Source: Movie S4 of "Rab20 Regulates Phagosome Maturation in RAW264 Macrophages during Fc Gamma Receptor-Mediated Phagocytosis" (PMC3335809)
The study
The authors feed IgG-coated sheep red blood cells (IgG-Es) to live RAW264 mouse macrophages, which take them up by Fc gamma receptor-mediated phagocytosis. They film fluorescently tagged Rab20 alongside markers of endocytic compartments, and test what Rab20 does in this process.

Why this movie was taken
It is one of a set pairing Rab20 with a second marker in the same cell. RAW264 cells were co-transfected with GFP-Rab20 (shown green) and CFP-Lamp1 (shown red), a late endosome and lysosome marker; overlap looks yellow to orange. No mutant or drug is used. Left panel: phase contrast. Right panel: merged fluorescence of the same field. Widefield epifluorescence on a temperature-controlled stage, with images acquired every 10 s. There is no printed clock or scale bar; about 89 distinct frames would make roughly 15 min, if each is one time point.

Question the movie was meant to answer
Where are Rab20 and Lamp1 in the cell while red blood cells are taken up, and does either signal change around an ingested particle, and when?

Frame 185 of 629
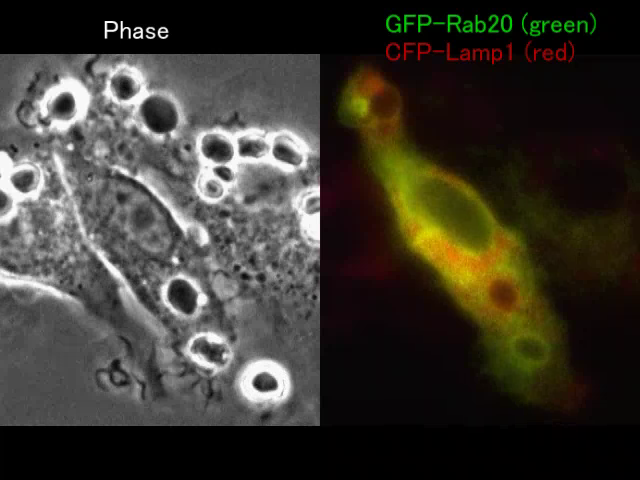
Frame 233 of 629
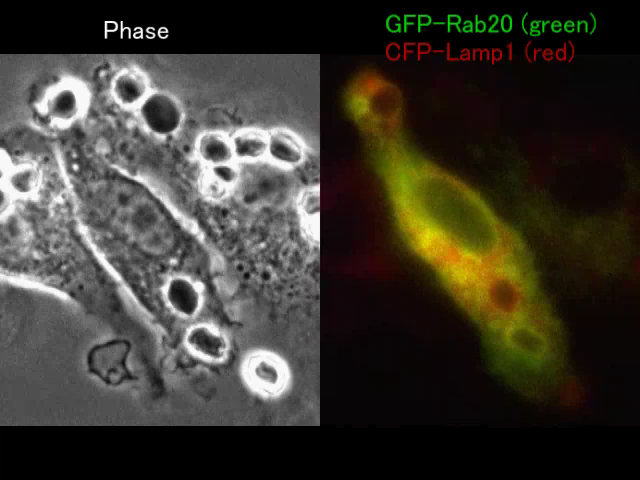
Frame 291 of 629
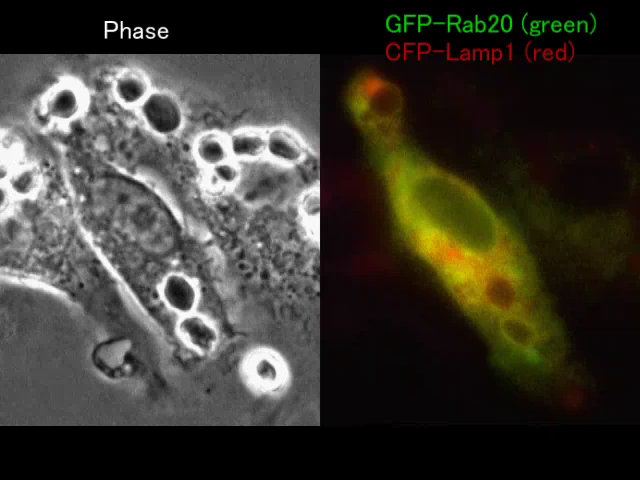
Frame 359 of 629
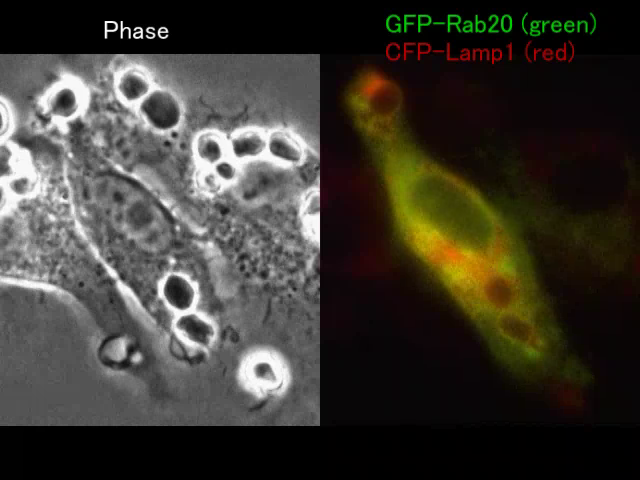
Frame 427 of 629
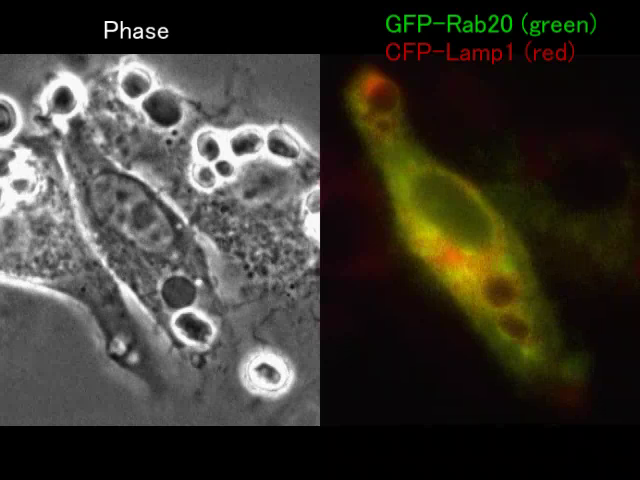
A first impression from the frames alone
Rab20-to-Lamp1 shift follows contact with an older phagosome, so the two may exchange membrane or contents directly. Seen: the halos touch by about frames 268-291. The new rim shifts most clearly toward Lamp1 over frames 291-359, and the older red cell changes abruptly at 389-399, while both outlines stay separate. Inference: besides ordinary fusion with late endosomes, a transient pore or shuttling vesicles could pass Lamp1 membrane to the newer phagosome, and content exchange could even help trigger the older one's change. The order is suggestive, but it is one pair, and arrival in Lamp1-rich cytoplasm alone could explain the timing.

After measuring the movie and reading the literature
Phagosome matures on schedule; neighbour contact looks incidental
In the one pair filmed, a compartment holding a freshly eaten red blood cell swaps its early label (Rab20) for a late one (Lamp1) around the time it touches an older compartment, but the colour shift starts before contact, fits the paper's usual timetable, and gives no positive sign of exchange between the two.

A macrophage that has eaten a red blood cell makes the new phagosome digestive by fusing it with late endosomes and lysosomes. The first reader saw a new phagosome change from Rab20 to Lamp1 after resting against an older one, and asked whether the two exchange membrane. The deciding tests, tracing labelled membrane or fluid and comparing timing in many touching and isolated phagosomes, cannot be run on these movies; there is one pair in one cell.

The contact is real. The movie holds 65 distinct images, about 10.7 minutes. The halos merge at images 26-28. The older red cell loses contrast at images 40-42, two minutes later, while outlines stay separate.

The order is not as proposed. The Lamp1/Rab20 ratio begins to climb at image 21 in two of three rim sectors (bootstrap 18-24), 50-70 seconds before halo merger, and at image 26 in the far sector. Rab20 falls from images 27-31. Whole-cell colour is constant.

Some measurements go the other way. Lateral-rim Lamp1 relative to neighbouring cytoplasm steps from 1.16 to 1.29 at contact, the far sector starts at contact, the near sector keeps gaining red afterwards, and the early red rise is shared by the cytoplasm and lumen. Early onset is thus partly a matter of position.

Exchange should mark the older phagosome, but its rim ratio drifts down slowly with no step, and a bright wall persists for at least five minutes. In the one true phagosome fusion seen, in Movie S2, the wall vanishes within one or two images, judged by eye.

Two of two isolated phagosomes examined gained a late marker: one Rab7 in Movie S3, measured, and one Lamp1 in Movie S5, by eye. Neither matches the timing test, and the S5 one lies near a Lamp1-positive structure.

The shift is already published: Figure 4 shows this phagosome, and Figure S2, from four experiments, has Lamp1 rising at 2-6 minutes as Rab20 peaks at 4-6 minutes, the timetable seen here. Inward movement speeding lysosome fusion is published for RAW264.7 cells (PMC9512794).

Conclusion: ordinary maturation during inward transport, about 75% likely. Seen: contact, earlier ratio onset in two of three sectors, persistent wall, no step on the old rim. Untested: where the Lamp1 came from, and why the older red cell changed. A small transfer below widefield resolution is not excluded, but is about 6% likely.

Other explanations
1. Direct membrane or content exchange by pore or shuttle vesicles (~7%). For: stable contact, near side first, local Lamp1 contrast step and far-side onset at contact. Against: ratio shift starts earlier in 2 of 3 sectors; old rim shows no step loss of Lamp1 or gain of Rab20; wall persists at least 5 min, whereas in the 1 true fusion seen (S2, file ~237-256, by eye) it vanishes within one or two images. A brief pore or sub-resolution vesicles cannot be excluded.
2. Shift due mainly to position or out-of-focus light (~15%). For: arrival site had red/green 0.94-1.13 beforehand; lumen ratio rises 0.88->1.54, outside red rises. Against: rim ends at 1.1-1.24 while outside is 0.83-1.01; Fig 4 separate channels show a Lamp1 rim at 10 min.
3. Contact triggers the older red cell's change (~3%, assessed separately in mechanism but same evidence: order only). Against: ~2 min lag; newer cell does not change. Lysis or loss of refractive contrast is inference. One neighbour-cell red cell rounds up at t11-12, milder and not a clean match.
4. Bleaching, drift, repeated frames: rejected; whole-cell ratio flat, duplicates collapsed.

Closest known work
PMC3335809 (source; opened) is nearest: same phagosome and same Rab20-then-Lamp1 order; does not discuss contact. PMC9512794 (opened by passages): RAW264.7 phagosomes moving centripetally fuse with lysosomes faster; nanoparticle cargo, fluid-dye FRET, no Rab20, no pairs. PMC5432432 (opened by passages): Rab20 phagosomes enlarge by fusion with Rab20 endosomes; partner is not a phagosome. PMC13143211 (opened by passages): macropinosomes fuse with phagosomes in an early window; Dictyostelium. PMC4004979 (one passage): Rab20 delays maturation. PMC5586347 (opened by passages): IgG red-cell phagosomes acquire LAMP-1, 73% at 15-min chase; fixed. PMC4363425 (abstract only). Searches aimed at phagosome-phagosome exchange (21, 26, 27, 32) listed no direct test. Left as new: only that one pair touched while one matured, with no demonstrated consequence.

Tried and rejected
Automatic centre refinement drifted (early and late rows), so rim timing uses hand-anchored phase centres; the old-rim trend relies on a check. S5 Lamp1 and neighbour red-cell measurements failed for lack of memory and were not rerun because the call allowance was spent; those statements are visual. S2 wall loss was judged by eye, not profiled. Rejected: bleaching or scaling, repeated frames, outright fusion of the pair, step exchange on the old rim.

